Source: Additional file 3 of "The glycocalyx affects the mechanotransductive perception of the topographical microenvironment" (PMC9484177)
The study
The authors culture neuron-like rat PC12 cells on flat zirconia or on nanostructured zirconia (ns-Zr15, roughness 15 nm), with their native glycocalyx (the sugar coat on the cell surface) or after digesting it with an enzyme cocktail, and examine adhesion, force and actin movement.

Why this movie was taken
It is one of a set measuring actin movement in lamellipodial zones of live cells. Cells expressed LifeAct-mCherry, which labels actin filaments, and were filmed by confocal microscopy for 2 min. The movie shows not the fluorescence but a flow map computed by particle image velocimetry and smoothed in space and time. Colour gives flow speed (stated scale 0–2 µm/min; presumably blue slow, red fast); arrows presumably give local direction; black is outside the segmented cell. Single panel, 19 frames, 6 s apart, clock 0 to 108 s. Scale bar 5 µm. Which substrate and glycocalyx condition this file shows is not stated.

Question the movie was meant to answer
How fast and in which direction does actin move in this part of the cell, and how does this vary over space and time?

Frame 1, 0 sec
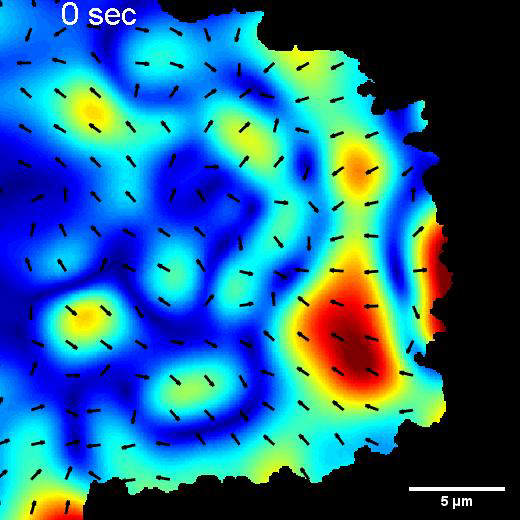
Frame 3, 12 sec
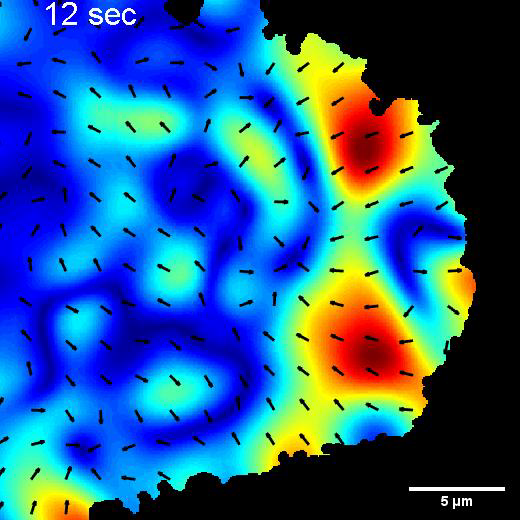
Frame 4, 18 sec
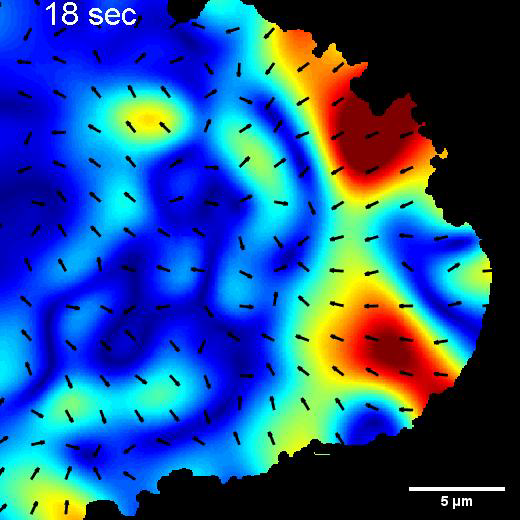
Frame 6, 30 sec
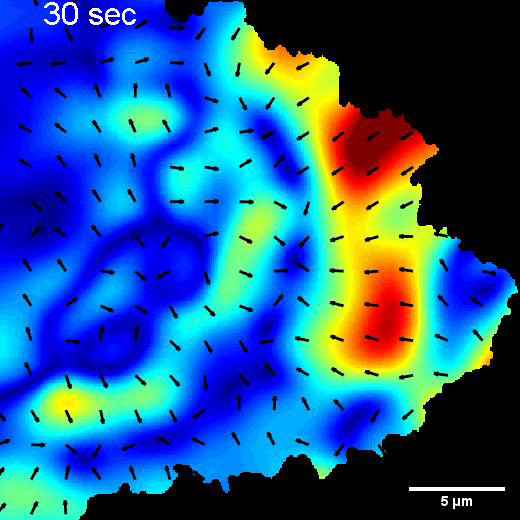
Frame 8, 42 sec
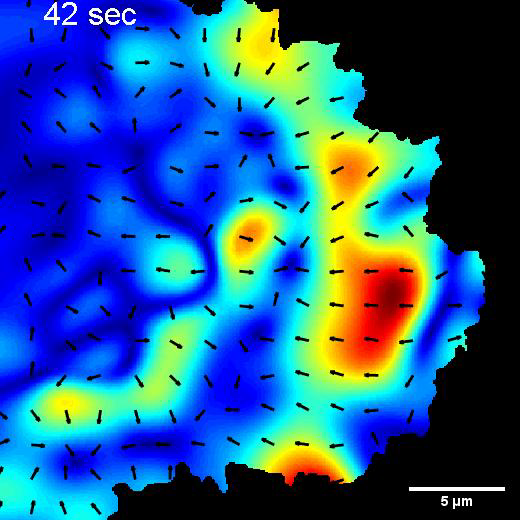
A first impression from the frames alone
Edge notches form beside the fastest actin cores, a possible threshold hidden by the weak overall edge-flow correlation. Seen: the edge withdraws or indents beside several fast cores. These are the lower corner by 12 s, the upper stretch at 18-30 s, the central core at 54-60 s, the lower burst at 72-78 s and the tip at 84-96 s. Moderate flow elsewhere goes with either advance or retreat. There are counterexamples: the edge advances beside fast flow at 12-18 s and below the core at 60-66 s. Inference: retrograde flow may cause retraction only above a speed that assembly cannot match, giving a nonlinear relation that a linear correlation would miss. The causal order is open, because a retracting or folding edge could itself produce fast vectors, and saturation hides the true peaks.

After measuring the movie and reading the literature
Cell edge tends to retreat beside fast inward actin
In this one cell the margin pulls back somewhat more often beside the fastest inward actin flow, but only within the outer 1-2 micrometres, and the data show no sign of a special speed threshold, although they are too few to exclude one.

What cannot be tested comes first. The movie is a smoothed, saturated flow map without raw fluorescence or membrane marker, and there is one cell per condition. Cause and time order stay open, and no claim here goes beyond four cells.

This PC12 cell, matched to flat zirconia with digested glycocalyx (Fig. 5B), loses area at 5 of 5 named places. "Beside a fast core" is clear at the upper stretch and the tip, where flow 1 µm inside is about 1.7 µm/min. At the lower corner, central-core rim and lower burst it was about 0.7-1.2 beforehand. Over the whole edge, retraction is more frequent beside flow that saturates the scale (67% against about 30%), with p=0.037 at 1 µm depth and nothing at 3 µm. Only 12% of strong retraction points lie beside fast flow, against a 7% base rate. The excess repeats in 1 of 3 other movies; in ns-Zr15 native the fastest flow goes with net advance.

Reading arrow direction gives a simpler picture. Rim flow and edge velocity are positively related in 4 of 4 movies at the outer micrometre. In main, 13 of 17 fast inward arrows lie beside a retracting edge, and at 0-12 s a fast outward rim accompanies an advancing edge. A straight line is not improved by a break, signed (dAIC +1.5) or unsigned (+0.4). The threshold is therefore not supported, but not excluded: few arrows lie beyond the break, two other movies weakly prefer one and flat native prefers the opposite.

Several results limit my reading. Correlations are weak (0.13 to 0.30). Dropping the first four frames lowers the slope from 1.85 to 1.03. Among inward arrows alone the slope is clear in 3 of 4 movies. Leaving out the fastest arrows brings the confidence interval to zero in main and both ns-Zr15 cells. I had thought that discarding direction hid the relation; the gain is clear in 1 of 4 movies, so I withdraw that.

Edge steps reach 6-11 µm/min, well above displayed flow, whose vectors appear capped near 2 µm/min per axis by the search window. Displayed flow alone thus cannot account for the retreats. A simulated edge moving over static actin gave the right sign but only 0.1-0.2 µm/min, so PIV edge-following is probably a contributor, not the sole cause.

The paper reports flow speed only; Figs 1, 5 and 6 and the searched supplement show no edge analysis. The additive rule is published for keratocytes (PMC3086868). What remains new is only a weak instance of it in PC12 flow maps.

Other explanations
1. Speed threshold (first reader). For: convex loss hazard in 2 of 4 movies (main, ns-Zr15 digested); signed break weakly preferred in ns-Zr15 native and digested (dAIC -5.3, -4.5; 15 and 13 arrows); slopes weaken without the fastest arrows. Against: no break in main, signed or unsigned; break of opposite sign in flat native (dAIC -3.0); unsigned break not favoured in 3 of 4 (main +0.4, ns-Zr15 native +1.9, ns-Zr15 digested +1.7; flat native -2.2, few fast arrows). Unproven, not excluded: extra-slope CI in main -9.2 to 4.3. About 15%.
2. Pure PIV edge artefact. For: effect only within 2 µm; by my reading a 0.6 µm box in a 1 µm search window caps vectors near 2 µm/min per axis while edge steps reach 6-11; 1 µm and 12 s smoothing. Against: simulated moving edge over static actin gave only 0.1-0.2 µm/min; this simulation also recovered only about half of an imposed 0.6 flow, so its magnitudes are rough. About 10% as sole cause, likely contributor.
3. Retreating mask cuts into an interior fast band. Fits the central core event; not the average (flow 1 µm inside 1.08 before, 1.10 after strong retraction; edge-moved part -0.03). About 5%.
4. Chance or segmentation jitter. Edge velocity lag-1 autocorrelation +0.28 speaks against pure jitter; p=0.037 is modest. About 5%.

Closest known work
Nearest: PMC3086868 (opened; keratocytes): polymerisation and the normal component of centripetal actin flow add vectorially at each perimeter point to give expansion or retraction; low friction gives retrograde flow and boundary retraction. Same: the local rule. Differs: keratocytes, steady shapes, adhesion varied. Left as new: only that a weak version is visible in four PC12 flow maps.
PMC5705165 (opened): model with boundary velocity = protrusion + actin flow at boundary; its threshold is contractility for motility, not local retraction.
PMC2535565 (opened): suggests protrusion-rate differences between cell types reflect retrograde flow rate; protrusion/retraction cycles; no speed-bin test in passages read.
PMC4398973 (opened): related actin PIV, search window chosen to span maximal displacement; fast lamellar retraction after collision; no threshold in passages read.
PMC3410878 (opened): faster flow with more persistent protrusion, so fast flow need not mean retraction.

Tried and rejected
My own idea that discarding flow direction explains the weak, bent speed relation: clear gain in 1 of 4 movies only; withdrawn as an explanation. Lagged correlations of unsigned speed -30 to +30 s: largest at lag 0 (-0.15), no lead readable. Mask-cuts-into-core as general cause. Pure edge-tracking by simulation. Break models, signed and unsigned: no gain in main. Arrow decoder checked by eye on frame 10 and by two head/tail measures agreeing for 97%; the darkness cut-off was then changed so that arrows on dark red are found.

